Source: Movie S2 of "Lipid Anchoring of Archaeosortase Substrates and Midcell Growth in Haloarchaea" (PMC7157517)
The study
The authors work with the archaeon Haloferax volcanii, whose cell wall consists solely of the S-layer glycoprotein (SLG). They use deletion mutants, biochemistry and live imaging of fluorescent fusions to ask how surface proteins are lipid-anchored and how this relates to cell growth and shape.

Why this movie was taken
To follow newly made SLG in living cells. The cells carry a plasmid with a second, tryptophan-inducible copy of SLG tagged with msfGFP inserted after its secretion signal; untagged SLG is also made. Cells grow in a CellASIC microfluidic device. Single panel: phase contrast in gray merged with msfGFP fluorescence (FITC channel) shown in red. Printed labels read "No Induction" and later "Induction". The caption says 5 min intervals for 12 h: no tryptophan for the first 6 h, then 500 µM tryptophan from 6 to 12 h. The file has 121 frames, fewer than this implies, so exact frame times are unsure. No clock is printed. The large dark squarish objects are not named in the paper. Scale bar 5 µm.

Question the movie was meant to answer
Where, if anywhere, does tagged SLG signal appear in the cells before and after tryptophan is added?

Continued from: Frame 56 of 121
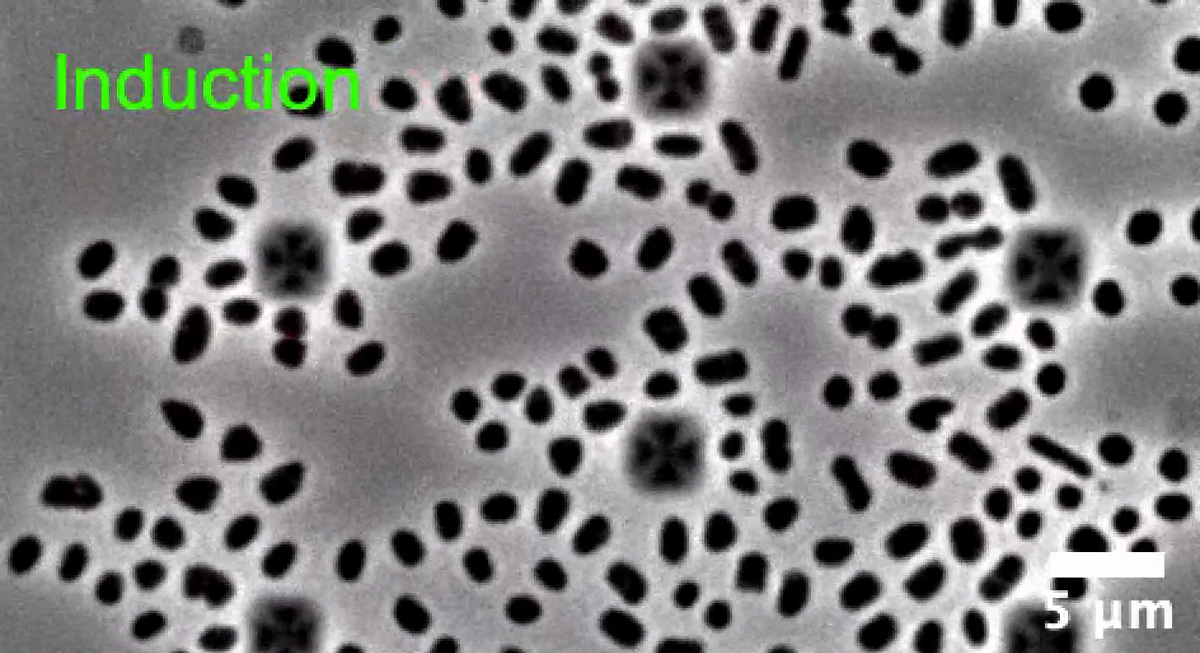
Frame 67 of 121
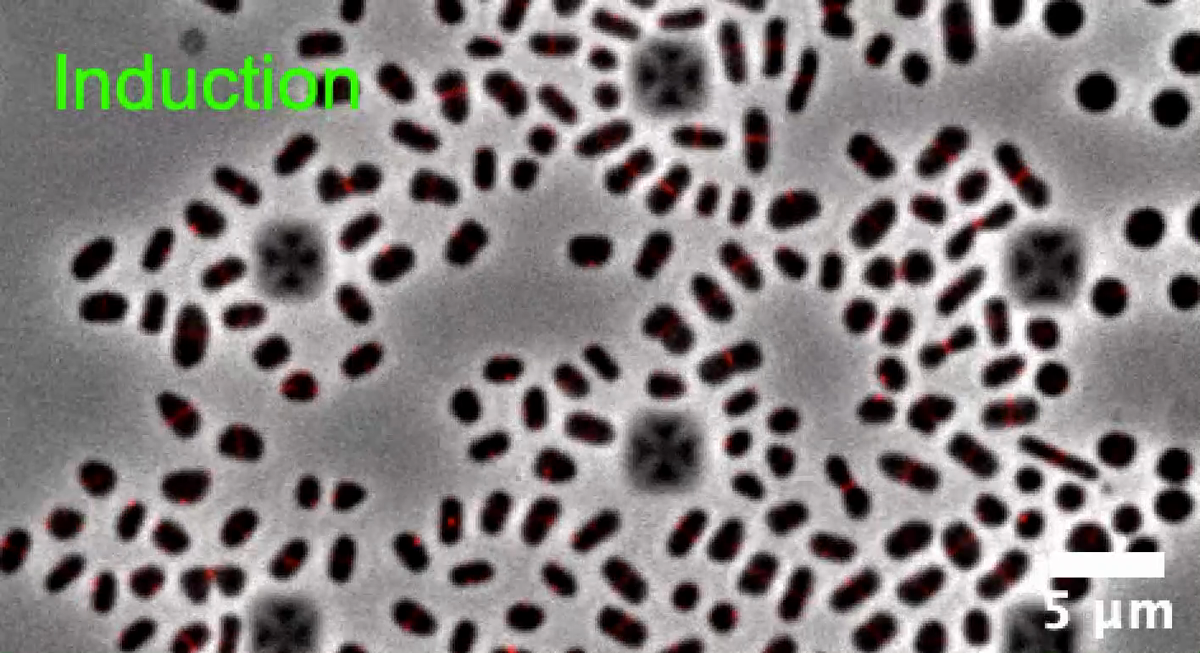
Newly made tagged SLG now reaches the cells, and it concentrates at midcell rather than coating the surface evenly. After a lag, faint msfGFP signal appears about five frames into the labelled induction, then strengthens as transcription, export and fluorophore maturation catch up. About 70% of elongated cells now have a midcell band, roughly three times brighter than their flanks, and about half of these show no measurable waist. The straight rod just right of and below the upper support is one, so extra envelope folded into a constriction cannot explain its band. Waisted cells near the right-hand support concentrate signal at their necks, and after separation some daughters keep it on their facing ends, making it part of their new poles.

The older wall stays much dimmer, so SLG is probably exported or inserted mainly at midcell, before and during constriction, and mixes slowly afterward. Selective capture there of SLG delivered elsewhere remains possible. The matching position makes leaky tagged SLG the likelier source of the pre-induction traces. Several round cells at far right neither divide nor gain clear signal, yet their outlines have enlarged by about 20 to 30% since the medium switch. They are therefore growing, and may lag in expression or be viewed end-on.

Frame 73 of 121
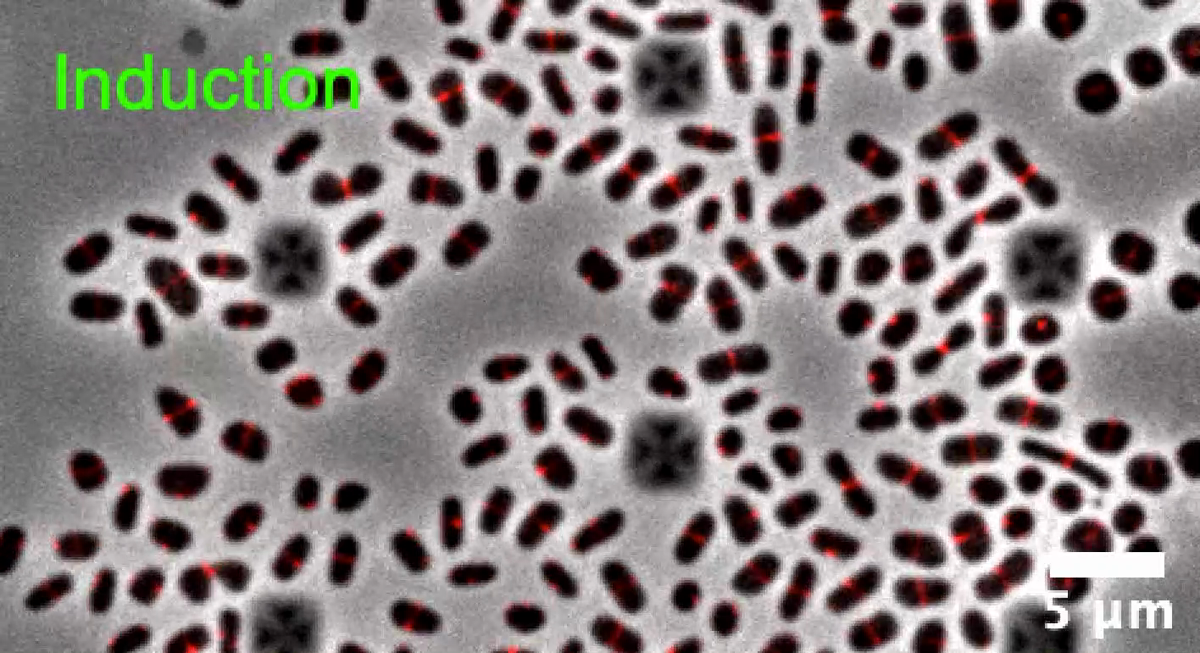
New tagged SLG keeps building up at midcell, and the bands sharpen while the rest of the surface stays much dimmer. Rods below the right-hand support, including the long thin one, carry brighter bands with little or no waist. This strengthens the case that wall assembly at midcell precedes constriction. Some separated daughters keep a spot on one end or side, consistent with label retained at a new pole.

The round cells at far right now join in: several gain signal, and some become oval with a band across them. They probably were slower to recover from the medium switch, or are tilting back into the plane, and now show a division axis.

Constriction is slow here. The thin-necked pair left of the right-hand cluster brightens at its neck but stays joined throughout, whereas earlier cells often separated within one to three frames. Completed divisions per cell have fallen about tenfold or more, while growth per frame has fallen by only about a third. A changed frame interval would lower both alike, so division itself is held back, perhaps by lingering disturbance, a cost of the fusion or crowding.

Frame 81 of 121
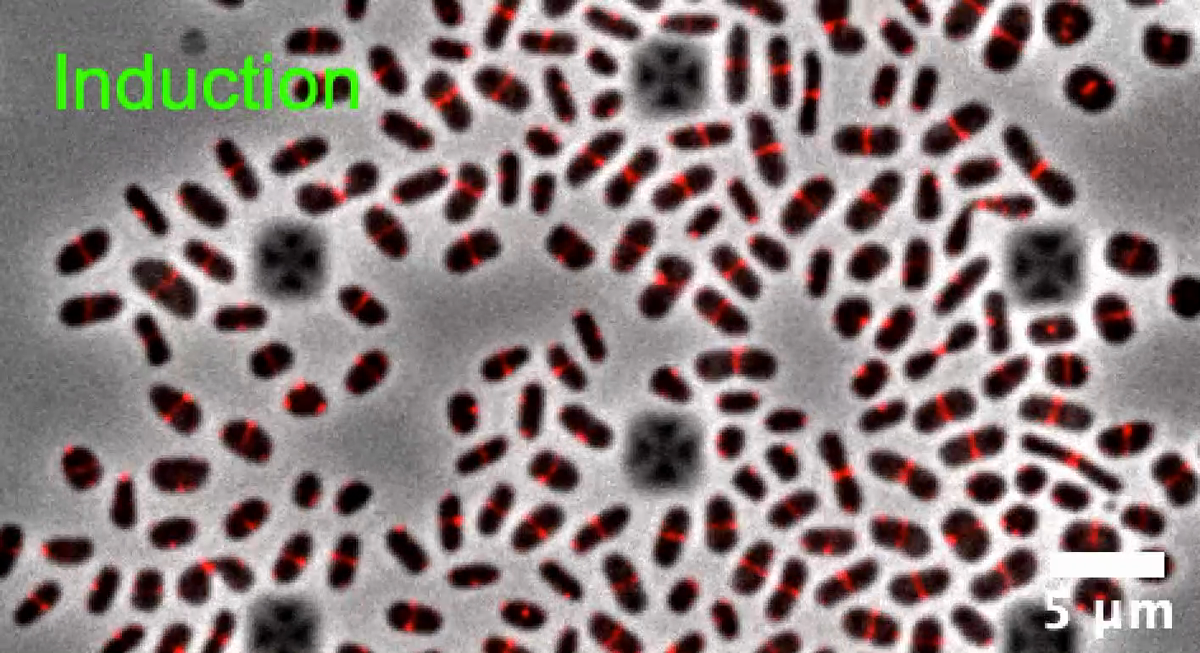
The cells keep exporting tagged SLG to midcell, and more of them now have a bright, well-defined division band. Near the right-hand support, rounded cells that had faint or patchy signal gain bands spanning their width, and a large round cell farther out acquires a short central bar. This supports their recovery of an organised growth site. Bands brighten but stay narrow, even in the long thin rod that still has no clear waist. If SLG enters there, either little new surface has been added yet, or older label thins out as it moves into the flanking lattice; the frames cannot separate these.

Late constriction remains slow. The thin-necked pair left of the right-hand cluster is still linked by a bright neck, while lobes just left of that support bend around a bright junction. SLG-rich wall probably persists there until the final split, although touching, already separated daughters could look similar.

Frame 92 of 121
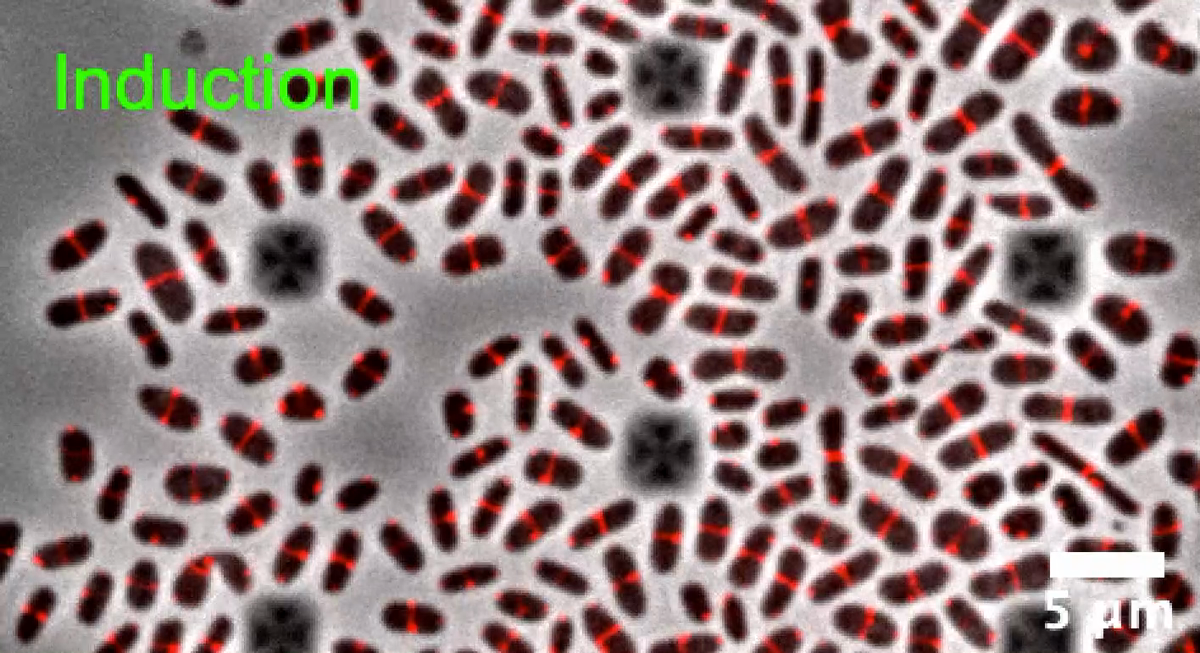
The cells now lengthen while still concentrating tagged SLG in a midcell band, so its position is maintained as surface is added. Below the right-hand support, a broad rod becomes clearly longer around a bright central band and still barely waists. Little growth no longer explains why such bands stay narrow. Perhaps label thins out as it leaves the assembly zone, untagged SLG dilutes it, or some surface enters elsewhere.

Existing zones strengthen. The large ovoid just left of the left-hand support brightens the thin, faint band it already carried, and a round cell at far upper right stretches into an oval as its short central bar extends into a band across it, continuing the recovery already noted.

Final separation stays slow. The thin-necked pair is drawn out into tapered lobes, apparently still linked by a labelled neck, whereas the bent pair left of the right-hand support comes apart. Each of those daughters has its own midcell band, so assembly there is probably set up anew around the time of separation, apart from label left at old division sites.

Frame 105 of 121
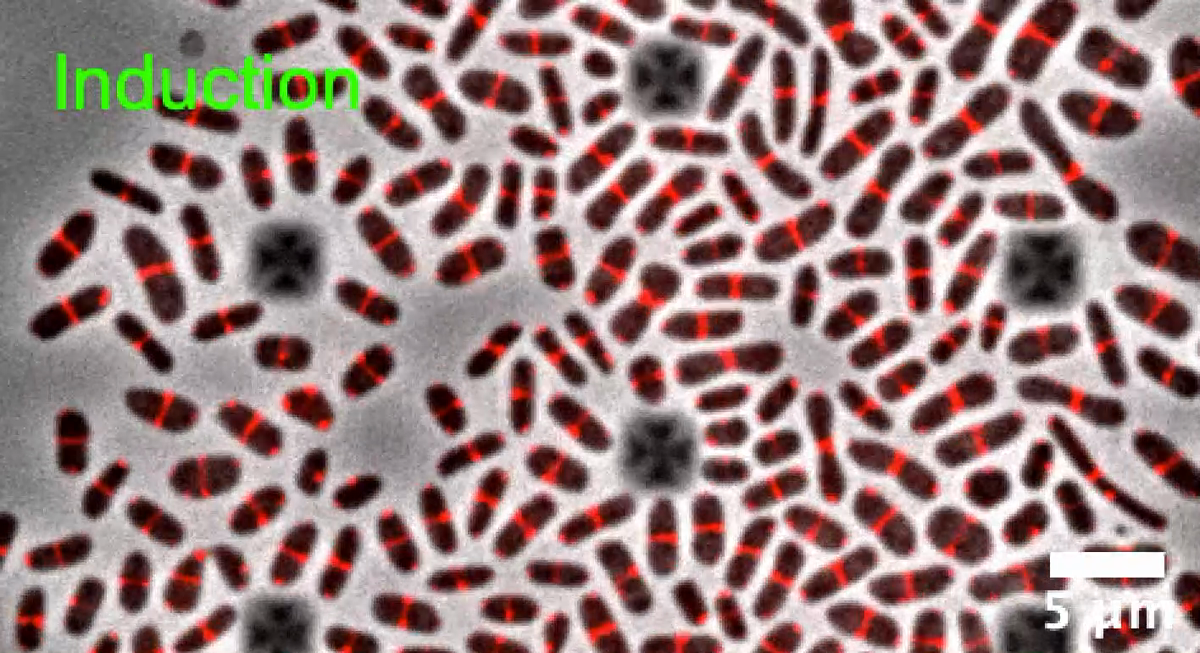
The cells keep lengthening around persistent midcell bands of tagged SLG, and most complete no division. Below the right-hand support, the broad rod grows clearly longer without widening and only now narrows slightly at its band; the ovoid left of the left-hand support also elongates. Growth mainly along the long axis is what surface added at midcell would produce, though it does not rule out some insertion elsewhere.

The thin-necked pair finally separates within the first few frames. Its daughters lose their drawn-out tips, and each soon has a band across its own middle, so new SLG is redirected there quickly after separation. Small spots at the ends of many cells are probably label left from earlier divisions.

The long thin rod bends as it grows and carries several labelled patches near its middle, suggesting more than one assembly site or older label being carried apart. Bands are not universal: one small round cell beside it keeps only edge spots and shows no clear division axis.

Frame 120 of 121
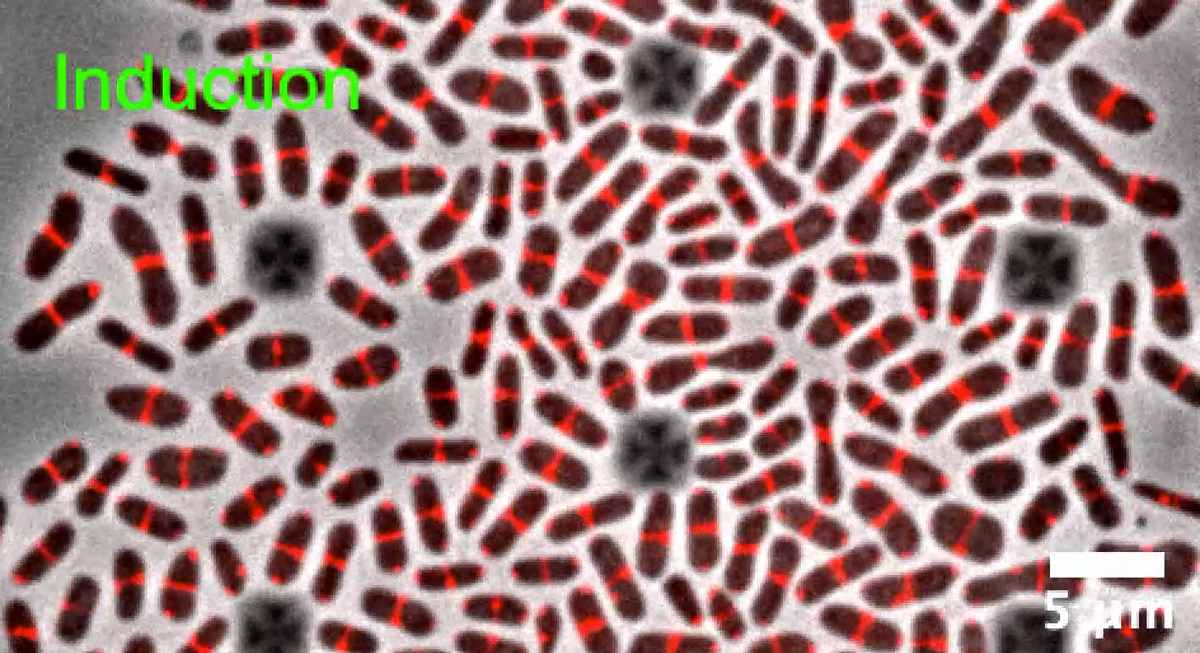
The long thin rod now completes division, and its two halves establish new assembly zones before they visibly part. It folds at the labelled region near its middle into an increasingly sharp kink. Each arm keeps a patch of tagged SLG beside the kink, and the upper arm also gains a band partway along. The arms then swing apart, the upper daughter keeping its band and a spot at its new pole. The earlier cluster of patches was therefore probably a splitting division site plus an emerging daughter zone, though the membrane may have sealed before the arms moved apart.

Elsewhere, an elongated cell left of the right-hand cluster narrows into a dumbbell around its labelled neck, and another at upper left pinches into two lobes. Most neighbours only lengthen, keeping narrow midcell bands. The small banding exception remains unbanded, with edge spots only. Together the cells show preferential midcell accumulation of new SLG after induction, with label retained at poles; insertion elsewhere is not excluded.

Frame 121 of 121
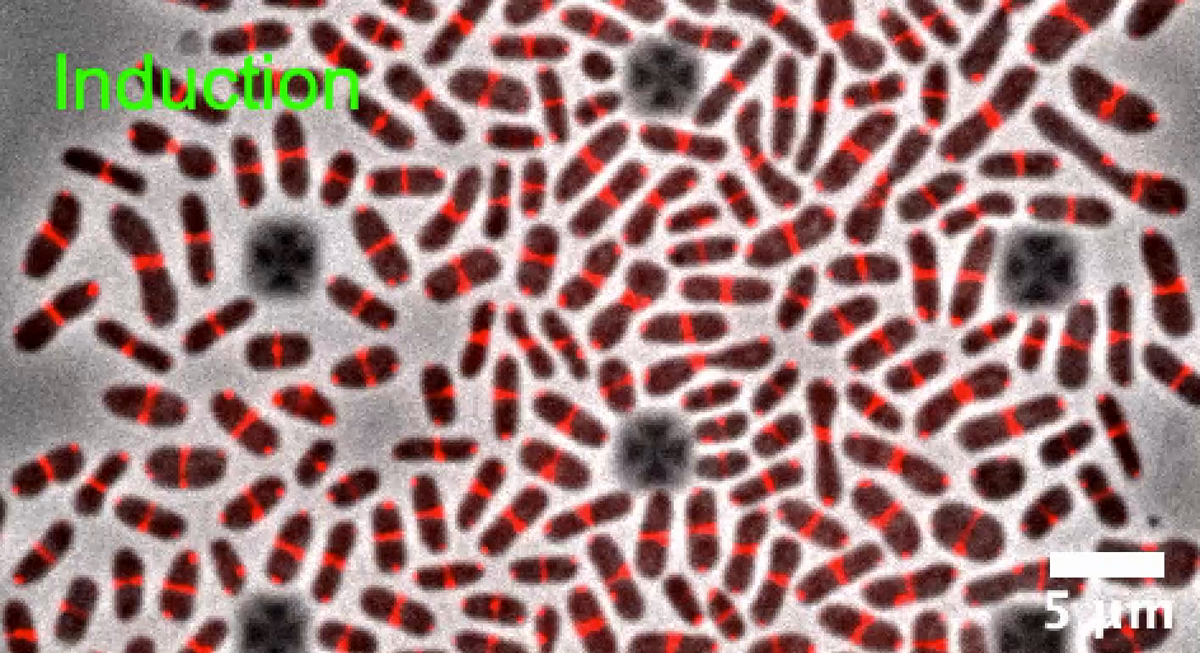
The cells show no new growth or division step in this single interval. They hold the same pattern, with tagged SLG concentrated in midcell bands and as smaller spots at many poles. The dumbbell-shaped cell left of the right-hand cluster and the two-lobed cell at upper left both still appear joined at their labelled necks, which fits the slow final separation seen since induction. The small round cell without a band still has only edge spots.

Many bands flare where they meet the cell's sides, and in the large round cell below it a thin line crosses between the edges. A surface belt seen in projection would look like this, supporting label in the envelope rather than in the cytoplasm.

So tagged SLG goes from faint traces before tryptophan to strong midcell accumulation afterward. Midcell export or insertion is the likeliest explanation, but this steady pattern alone cannot exclude capture there of SLG delivered elsewhere.

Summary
*Haloferax volcanii* must enlarge and divide while keeping its only wall, the SLG lattice, sealed. In frames 1–55 (nominally 0–6 h, no tryptophan), the cells built wall almost entirely from untagged SLG. Their area doubled in roughly 27–35 frames, close to the rate in the same paper's 5 min movie of other strains, so these frames probably span nearer 4.5 h. They multiplied out of phase, with gradual growth followed by constriction that often finished within one to three frames. Division outran growth, so typical projected area fell from about 2.3 to 1.6 µm². Broad cells often closed from one side, whereas narrow rods pinched evenly. A few cells carried faint traces, several at division sites.

The label changes to "Induction" at frame 56, when many cells shifted and some at one side looked round. After about five frames, probably reflecting expression, export and fluorophore maturation, tagged SLG became detectable. By frame 67 it formed midcell bands, many before any waist, and these sharpened by frame 81. From frame 92 to 121 (nominally 12 h), cells lengthened at nearly constant width around persistent bands and seldom divided. Some daughters formed new bands before or soon after separation, and spots at many poles probably mark old division sites.

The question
The movie answers the question clearly for location, but only partly for mechanism. Before tryptophan (frames 1–55), nearly all cells lack detectable tagged SLG. Rare traces, as at the waist in frame 55, probably reflect leaky expression, although autofluorescence is possible. After induction, about 70% of elongated cells have a midcell band at frame 67 and about 90% by frames 105–121, with midcell roughly three to four times brighter than the flanks and weaker spots at many poles. A few cells lack bands. Dim signal over the flanks rises along with the bands and exceeds the background outside cells; it could be lateral wall, unexported protein or out-of-focus light. Midcell export or insertion is the likeliest explanation, and midcell incorporation of new S-layer has been reported in other archaea [PMC8187382]. Capture of SLG delivered elsewhere, and some lateral insertion, remain possible. Untagged SLG is unseen.

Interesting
1. Broad cells often divide from one side (frames 30–55). FtsZ assembly or wall remodelling may be uneven. I am confident of the shape, not the cause. In the same paper's FtsZ1 movie a broad cell also cleaves from one side, with FtsZ1 lying ahead of the cleft, so this is not special to the SLG strain. Imaging FtsZ1 and FtsZ2 in three dimensions would show whether partial arcs precede notches.

2. Division nearly stops after induction (frames 67–121): completed divisions per cell fall at least tenfold, while growth per frame falls by only about a third at first and later by more than half. A changed frame interval cannot explain both. Part of the delay may be small cells regrowing, but by frame 120 typical cells exceed their starting size. Growth mainly in length began before tryptophan, so induction did not start it. The fusion could hinder wall closure, but tryptophan, crowding or the medium switch could contribute. Controls should include tryptophan with an empty plasmid, extra untagged SLG, a mock switch and timestamped imaging.

3. Midcell bands appear before waists, and some daughters form bands before visibly parting (frames 67, 92 and 120). A positioning system may direct SLG delivery before constriction; in other work FtsZ1 marks midcell early and FtsZ2 acts in constriction [PMC8187382]. I am fairly confident of the order. Two-colour imaging with FtsZ1, FtsZ2 or SepF, plus their depletion, would test dependence; pulse-chase labelling would test whether pole spots are old SLG.

